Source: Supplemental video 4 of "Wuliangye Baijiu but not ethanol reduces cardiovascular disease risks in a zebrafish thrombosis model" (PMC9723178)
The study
The authors use arachidonic acid (AA) to induce thrombus formation in zebrafish embryos, and compare embryos also given aspirin, Wuliangye Baijiu (a Chinese distilled liquor) or ethanol at the same concentration.

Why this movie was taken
It is the AA-Wuliangye example in a set of five blood-flow movies (control, AA, AA-aspirin, AA-Wuliangye, AA-ethanol). By the methods, embryos were kept in Wuliangye (0.3% ethanol, v/v) from 48 h post-fertilization, then given 30 µM AA for 45 min at 72 h. The red signal is consistent with Tg(gata1:DsRed), which marks blood cells; the line is not stated for this file. For flow movies embryos were held in 1% agarose without anaesthesia. One whole animal is shown, in a screen recording; the strip at right lists other files (names beginning "AA-", red and green thumbnails) and is not data. Those names do not confirm the group; it comes from the caption. Playback was slowed to 6 frames per second; real frame interval and scale are not given.

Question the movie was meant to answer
Where are blood cells, and how do they move, in an embryo given both Wuliangye and AA?

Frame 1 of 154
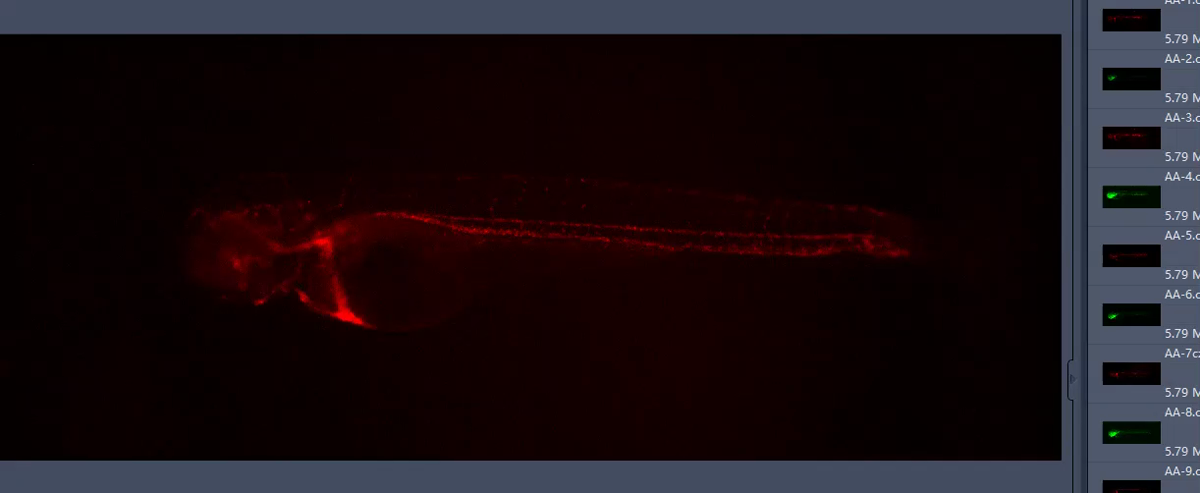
The circulation of a roughly three-day-old zebrafish is a single loop: the heart, lying between head and yolk, pumps blood through the gill-arch arteries into the dorsal aorta, which runs to the tail. Blood returns by the caudal and posterior cardinal veins, joins head drainage, and crosses the yolk in the common cardinal vein to reach the atrium. The label, probably gata1:DsRed, reports mainly red cells. Thrombocytes, the fish counterpart of platelets, would convert AA through cyclooxygenase to thromboxane, which drives aggregation; aspirin blocks that step. A clot would therefore show only indirectly, as red cells stalled in the tail and depleted near the heart. The test is whether this pattern appears despite Wuliangye, whose ethanol needs its own control.

Here red cells occupy the whole loop. They form two parallel, grainy tracks along the trunk, probably aorta and cardinal vein, that meet near the tail tip, while the intersegmental vessels are only faintly marked. The strongest signal fills what is probably the common cardinal vein, down to the heart inflow, so many cells have reached the venous return. The slightly brighter tail end could be the normal vascular turn or some pooling. One frame cannot show whether any of these cells are moving.

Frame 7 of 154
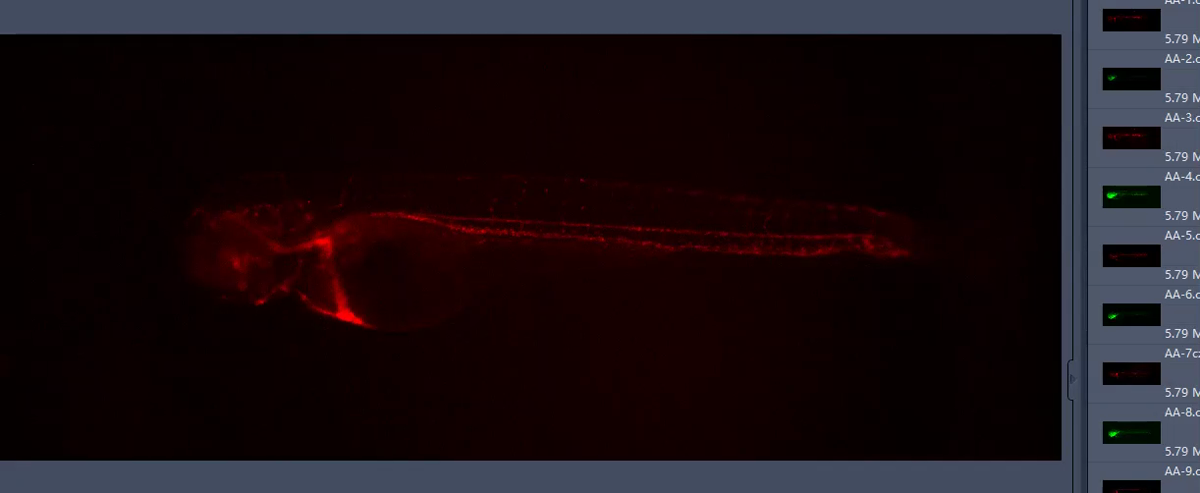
The heart is probably beating, and blood is streaming both ways along the trunk of this embryo given AA and Wuliangye. At first a bright knot of labelled cells sits at the head end of the strand that runs from the yolk-crossing vein's inflow toward the jaw, probably ventricle or outflow. By the end that knot has faded while the middle of the strand has filled. Filling that alternates between two sites is what chamber contraction would produce, though so few changes cannot give a rate.

The inflow corner stays full, but it is too bright for small losses to show. Along the trunk, the grain of the upper track shifts tailward and that of the lower track headward, by roughly 0.3% of body length each time the picture renews, every third frame. The two tracks are therefore aorta and cardinal vein, and both carry moving red cells. The brightest points at the tail turn stay in place, so a local stall there remains possible.

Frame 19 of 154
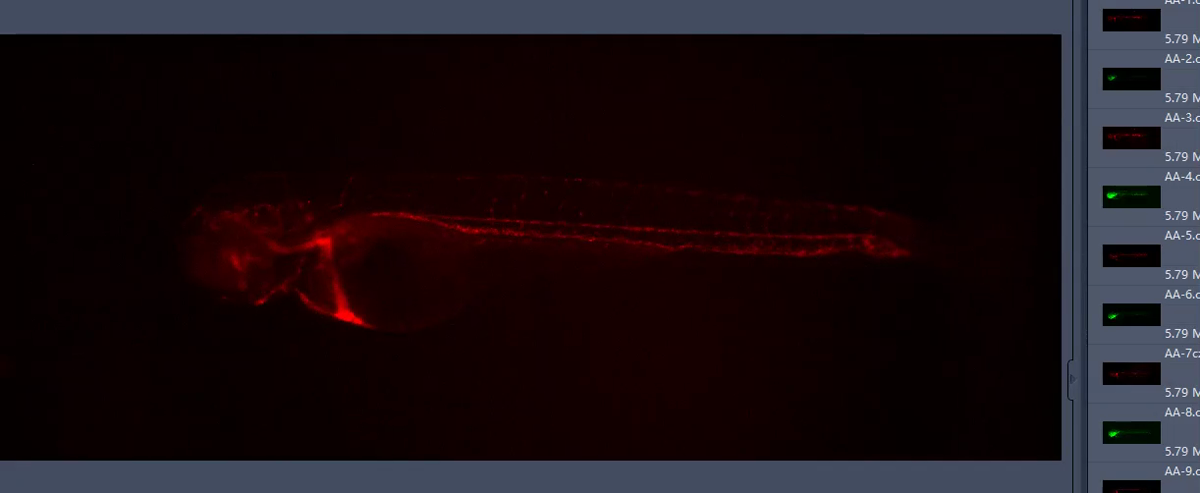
The heart goes on contracting without any visible net shift of red cells from the heart to the tail. The labelled blood between the yolk vein's end and the gill arches is a narrow strand at first, swells and bends toward its head end, thins again, then bows inward as a broader curve. This back-and-forth change is best explained by chambers filling and emptying, and it supports the earlier reading of a beat, though sparse sampling still gives no rate.

The inflow corner stays full throughout, as does the junction where head and trunk drainage enter the common cardinal vein. Return therefore probably keeps pace with output, although a packed vein alone could also hold slow blood. Along the back, the sparse bright points in the intersegmental and dorsal vessels differ between the two times, suggesting that individual cells pass through these narrow branches. The tail end remains bright, with no obvious growth that would indicate progressive trapping.

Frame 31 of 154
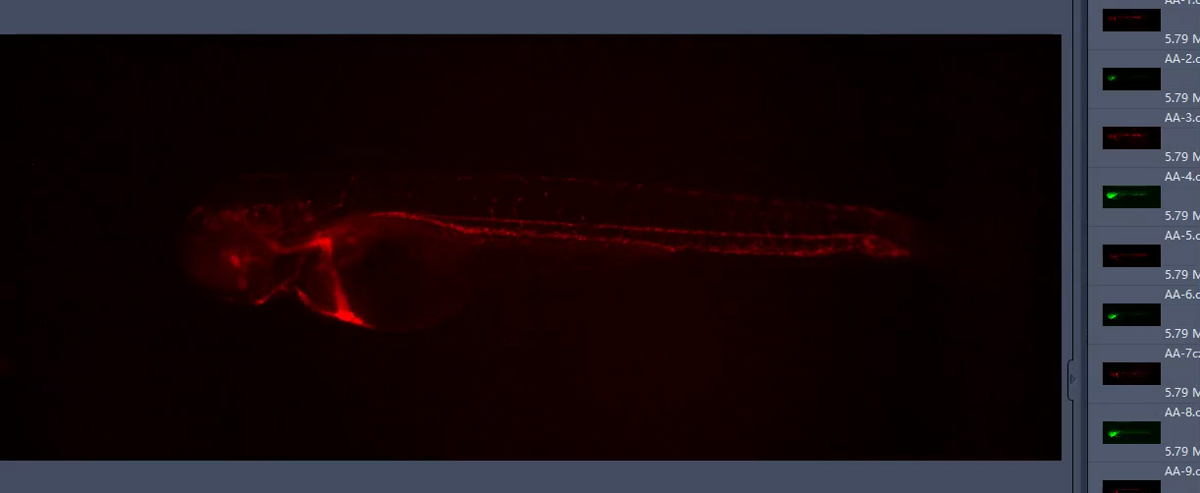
The circulation stays close to a steady state while the heart keeps pulsing: red cells keep the same overall distribution around the loop. A knot of labelled cells forms at the head end of the heart strand at frame 22, fades over the next two pictures and is back at frame 31, as repeated filling and ejection would produce. The inflow corner of the common cardinal vein and its junction with head and trunk drainage stay filled.

In the trunk, grain keeps shifting tailward in the aorta and headward in the vein. Single cells also move in the fine branches: one slides headward along the dorsal longitudinal vessel and another sinks down an intersegmental vessel toward the main tracks, both far slower than the aortic stream. The tail-end signal neither spreads nor brightens. AA exposure lasted 45 minutes, so a small clot could already have formed and would look equally stable, and nothing here separates a Wuliangye effect from an ethanol effect or a weak response to AA.

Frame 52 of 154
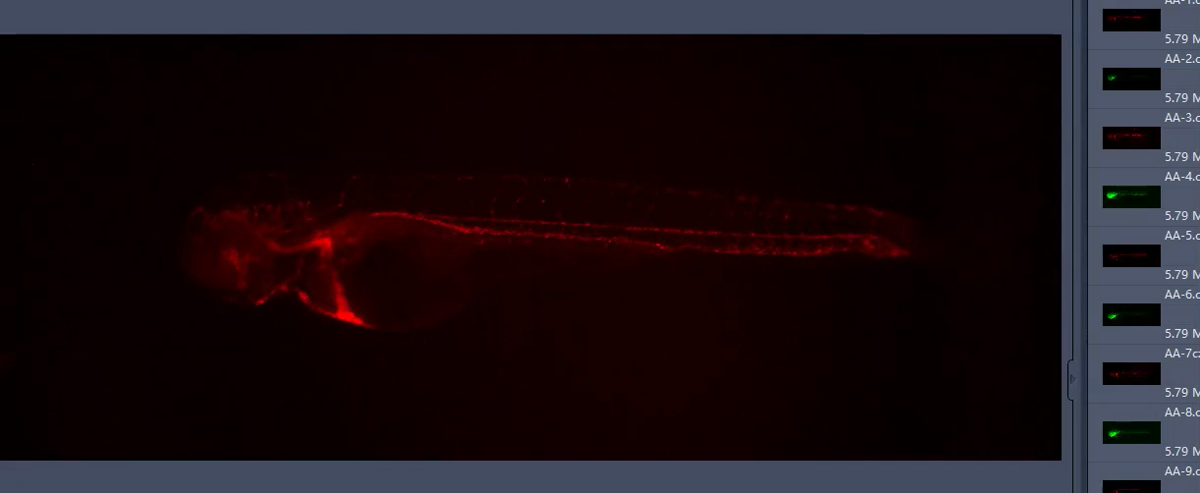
The heart is still passing red cells in pulses. The labelled strand running headward from the inflow thins at its head end, then arches toward the vessel under the jaw, probably the ventral aorta, straightens, and finally ends in a brighter bulge. The faint gap between strand and vessel partly fills and reopens, as expected if the ventricle sends blood into the outflow in separate ejections. The knot returns roughly every ten frames, although a faster beat sampled too sparsely could look the same.

Around this pump the main loop keeps moving, with grain still shifting tailward in the aorta and headward in the vein, and the tail end shows no growing pool. In the dorsal longitudinal vessel, the cell that was sliding headward reaches the mouth of an intersegmental vessel by about frame 43 and brightens there without moving on. The descending cell in the neighbouring intersegmental branch merges with the main tracks. Traffic in the fine branches is therefore slow and uneven, while the main loop is maintained.

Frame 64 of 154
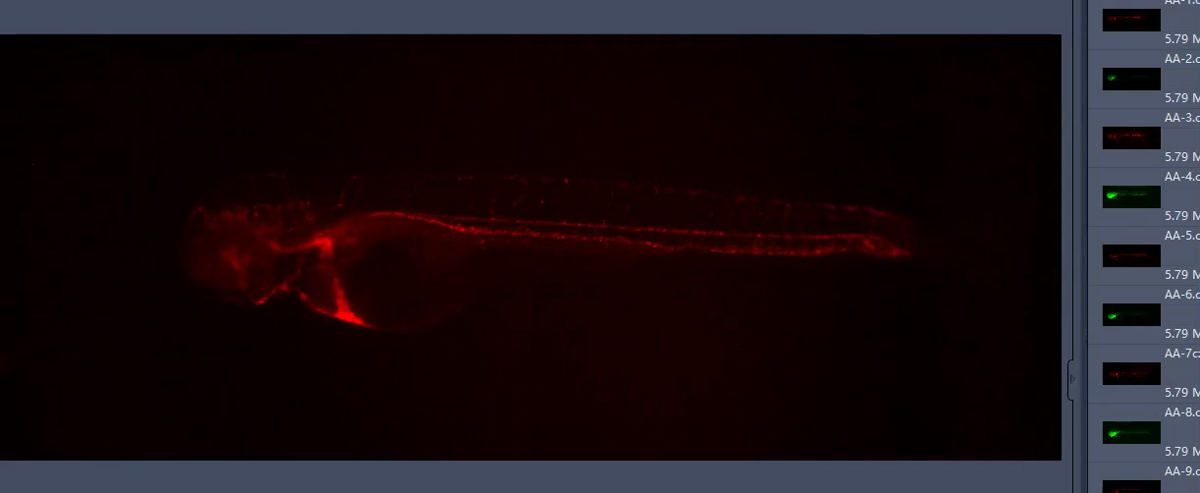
The heart keeps ejecting labelled red cells in pulses. The strand leading headward from the inflow is continuous at first, later thins along its middle while a compact bright knot sits at its head end, and shortly afterwards is more evenly filled. Such redistribution is consistent with chambers contracting and refilling. The inflow corner stays full, and the two trunk tracks keep streaming in opposite directions, tailward above and headward below, without a growing pool at the tail.

In the fine dorsal vessels some cells have paused. The cell that slid to the mouth of an intersegmental vessel stays there, and another cell partway down a neighbouring intersegmental vessel, which had been creeping downward, now barely moves. Because both travelled earlier, fixed fluorescence is a poor explanation; slow or briefly lodged cells fit better. On the side of the head just ahead of the trunk, a point that had been stationary begins to dim and shift slightly. Any such stall is local, with no visible effect on the main loop.

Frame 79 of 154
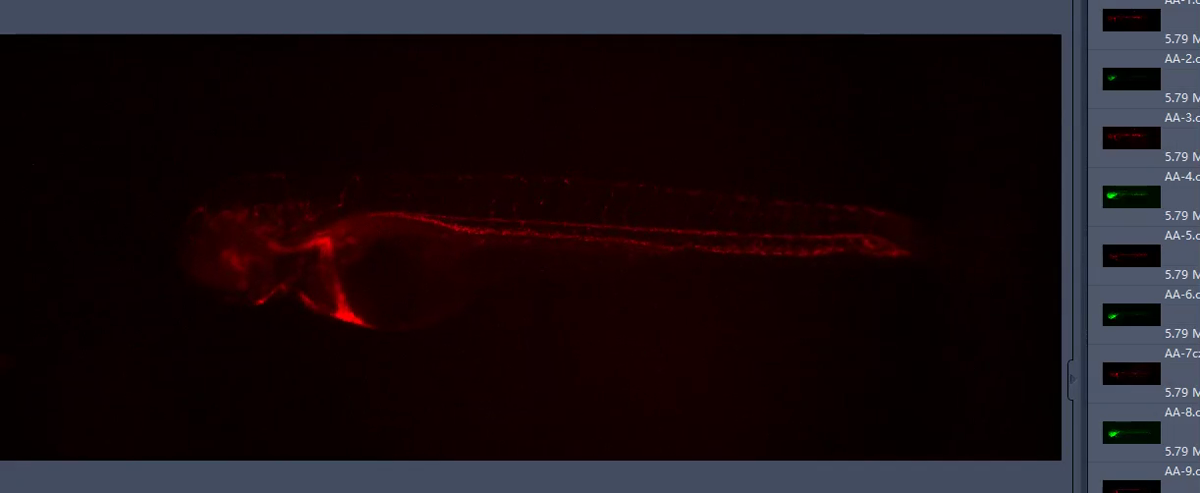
The heart continues to move red cells in pulses, and the circulation as a whole stays near steady state. The labelled strand leading headward from the inflow is mostly continuous at first, but by the end it pales beside the inflow corner while a brighter segment remains farther headward. Blood being displaced between chambers would produce this, although chamber movement out of focus could add to it. The inflow corner stays filled, so the changing strand does not reflect an emptying venous return.

In the trunk, red cells keep streaming tailward in the aorta and headward in the vein, at much the same pace as before, and the tail end gains no pool. By contrast, the cell at the mouth of an intersegmental vessel and the one partway down the neighbouring branch hold still. Slow or lodged cells are the likely reading, since both had moved earlier, but narrow branches with little driving pressure could pause cells without any clot, and nothing ties these spots to AA.

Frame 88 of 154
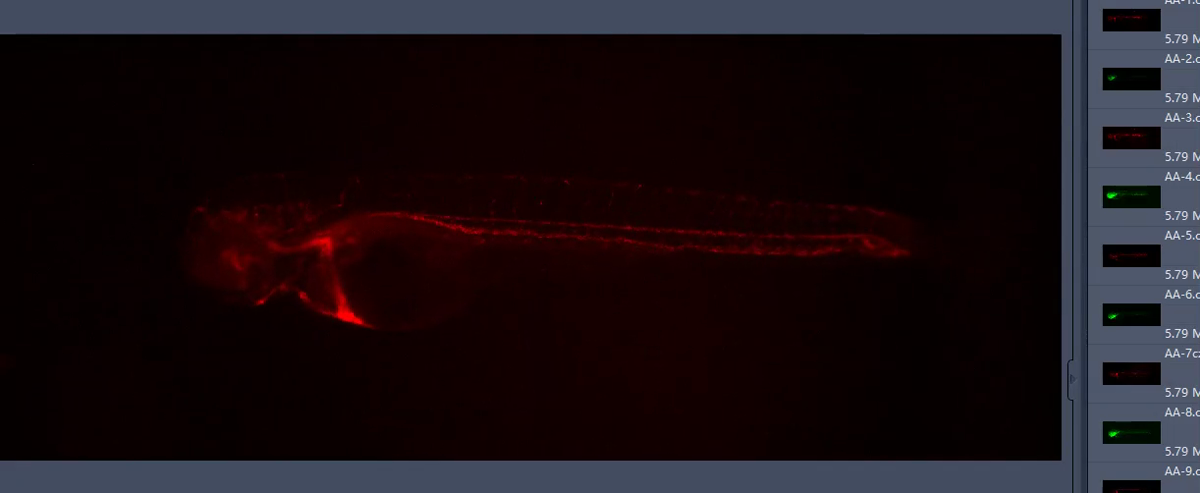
The heart refills the stretch that had paled beside the inflow, so that gap was a passing phase of pumping, not a lasting loss of red cells. The labelled strand becomes continuous again from the inflow corner, while the broader segment at its head end narrows into a small, bright knot, next to the vessel leading under the jaw. Blood gathered in a contracting ventricle or at its outlet could look like this, but the chamber boundary is not resolved, and the same knot has come and gone before, which makes a fixed clot there unlikely.

The common cardinal vein and its junction stay packed, and the tail end gains no pool, so venous supply still appears to meet the heart's demand. The grain of the trunk tracks differs again, probably from passing cells. The persistent dorsal point is still present, leaving a few lodged cells possible without any visible effect on the main loop.

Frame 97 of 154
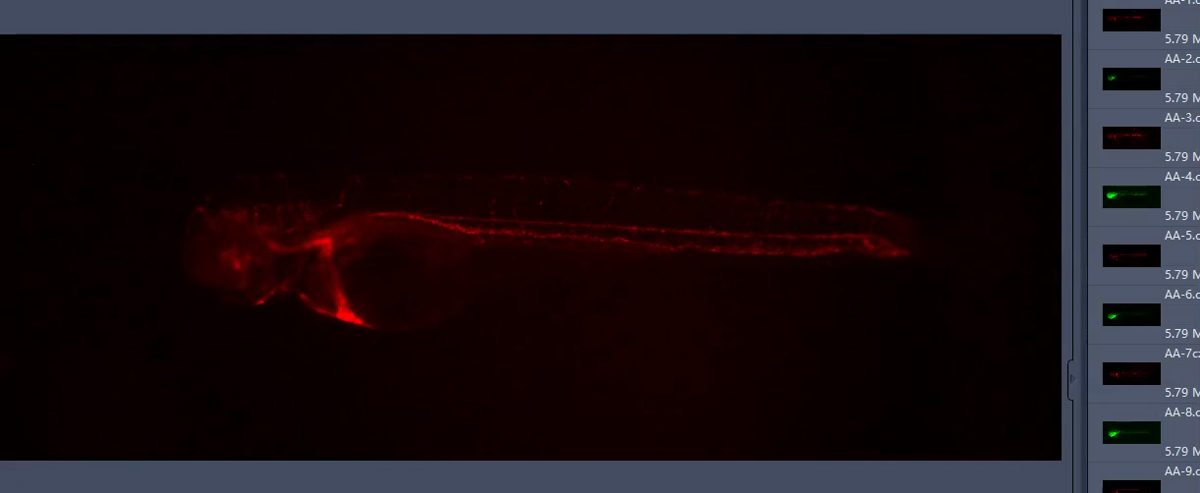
The heart keeps moving red cells in pulses, and the knot at the head end of the labelled strand proves temporary. It dissolves after frame 93 as the strand becomes a smoother taper, fuller toward the inflow corner. A ventricle or outlet emptying while blood refills behind it would do this, although the chambers are not resolved. The loss of the knot further weakens the idea of a fixed clot there.

The inflow corner and the venous junction stay full, the trunk tracks keep streaming and the tail end gains no pool, so venous supply still seems to meet demand. In the dorsal mid-trunk, a compact bright point on the longitudinal vessel stretches into a streak that runs down into an intersegmental vessel, as expected of a red cell turning the corner into a narrow branch. Farther headward, the cell resting at another branch mouth has not moved on, so a small local stall is still possible alongside a working main loop.

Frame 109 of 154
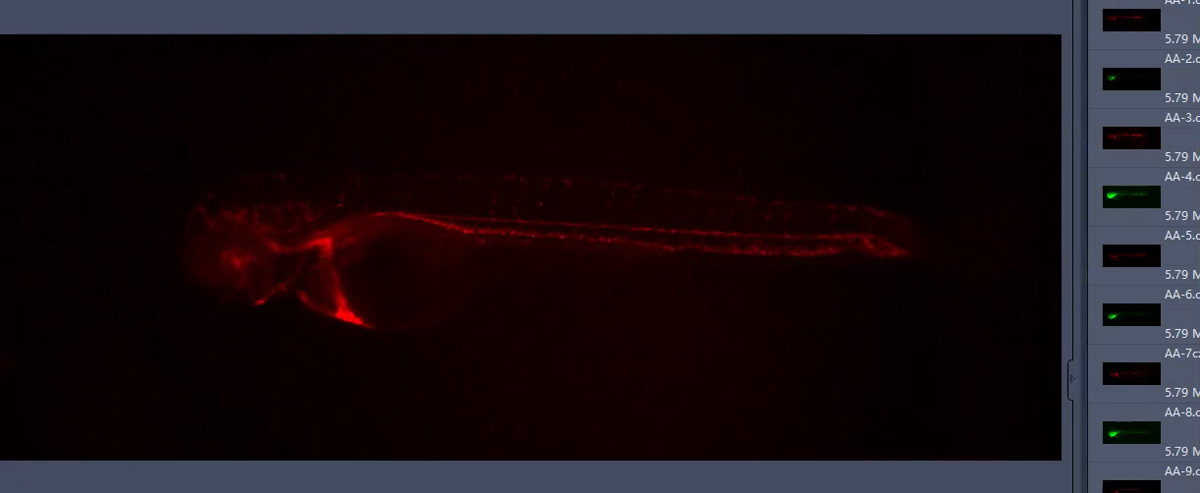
The heart again shifts red cells between its inflow and outflow ends, with no lasting gain or loss at either. The labelled strand begins as a taper, gathers into a brighter, broken head end, which then fades while the inflow side stays full. It finishes as a smoother, broader segment near the outlet, beyond a paler middle. A ventricle filling and ejecting would do this, although these samples may come from different beats, so their order is not the order of one cycle.

The common cardinal vein and its junction with head drainage barely change, so venous supply still buffers each pulse. The trunk tracks keep their continuity with altered grain, and the tail end gains no pool. Among the intersegmental vessels some bright points dim and another appears lower down, favouring passing cells there. The point on the slender vessel behind the head stays put, so a lodged cell or a refilled bend remains possible.

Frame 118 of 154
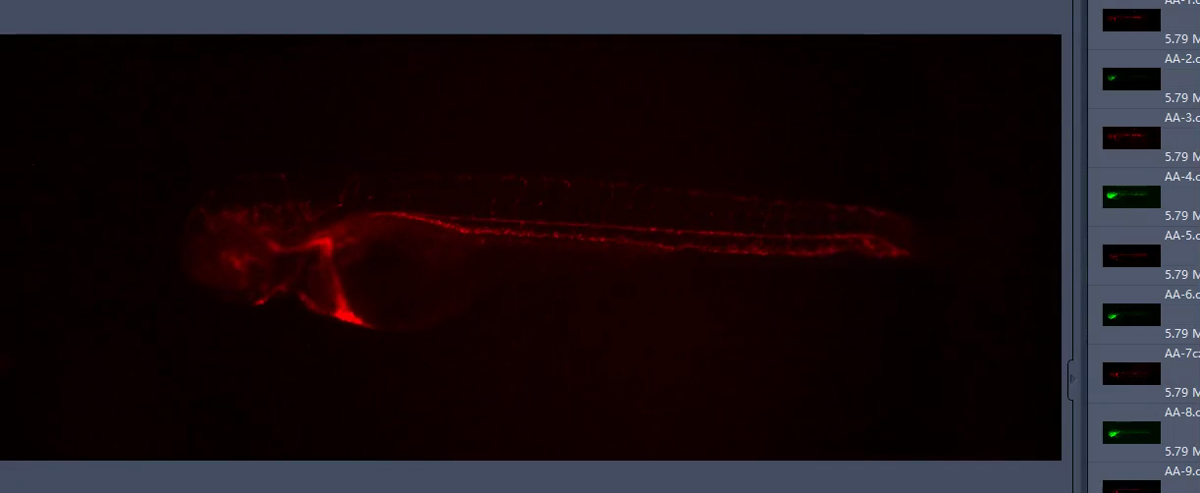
The heart continues its pulsed pumping, and red cells at its outflow end thin out and return while the inflow side stays full. The labelled strand keeps its fuller head end at first, narrows to a faint taper, then regains a short, broad segment near the outlet beyond a paler middle. It ends close to where it began, so this is recurrent filling and emptying rather than progressive loss of cells. The beat phase is still unresolved.

The common cardinal vein and its junction with head drainage stay packed, and the tail end gains no pool, so return still appears to support output. In the intersegmental vessels, the point that had appeared lower down no longer stands out, which favours a passing cell over a lodged one. The point behind the head only dims and stays in place, so a small local stall there cannot be excluded.

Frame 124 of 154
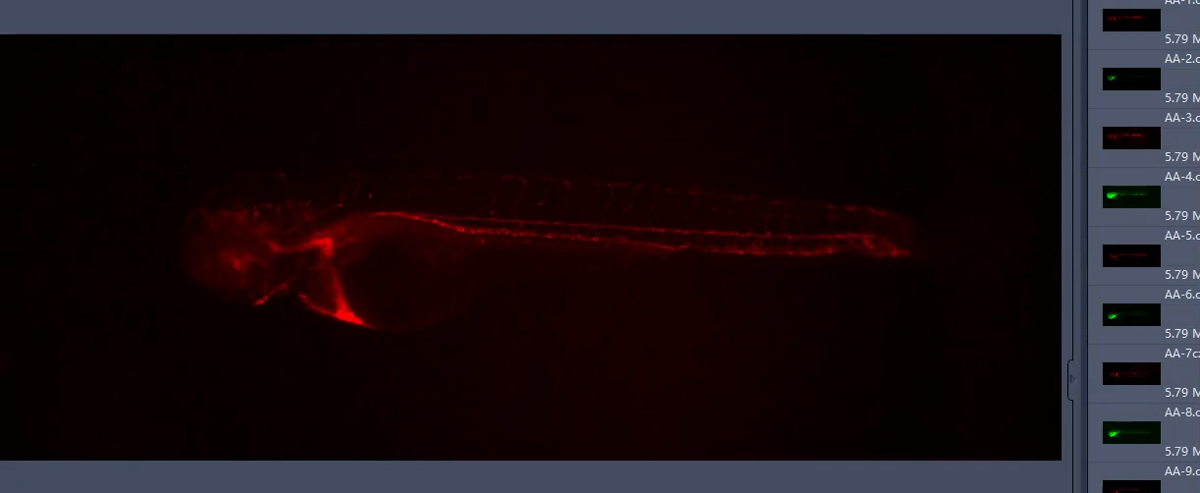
The heart refills the middle of its labelled strand, so the paler stretch seen at the end of the last interval was again a passing phase of pumping. A small knot remains at the strand's head end while the part behind it evens out into a continuous band from the inflow corner. This fits red cells entering chambers that had just emptied, though the beat phase remains unresolved.

The common cardinal vein and its junction with head drainage stay packed, and the tail end gains no pool, so venous supply still appears to match output. In the anterior trunk, just tailward of the slender vessel behind the head, a faint point brightens but hardly moves. It could be a slow cell in a fine dorsal branch, or a fixed spot whose brightness varies. Together with the persistent point on that slender vessel, it leaves room for sluggish flow in small branches, without visible cost to the main loop.

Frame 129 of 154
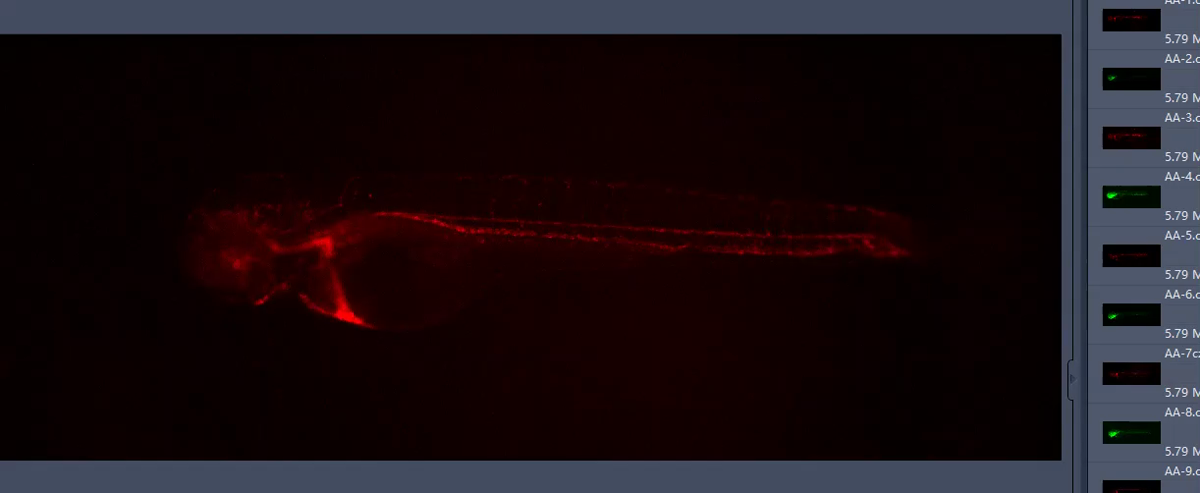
The circulation shows no visible change here because no new picture of it is recorded: the view from frame 124 to frame 129 is a single held image, only re-encoded at the end. The stillness of the tail vessels in this interval is therefore no evidence that their red cells have stopped, and the loss of a faint point above the aorta is no evidence that a cell passed.

The pictures up to this one do say something about the tail. Grain in the aorta slows steadily toward the tail end, from roughly 0.5% of body length per new picture in the front trunk to under 0.1% near the turn, and returns headward slowly in the caudal vein. Two bright points at the tail turn have kept their places since the start. They could be slow or lodged cells, a refilled bend, or resident red-cell precursors, since the caudal plexus is a blood-forming niche at this age (PMC9977867). Slow flow at the far end of the loop could be normal, so neither finding shows a clot.

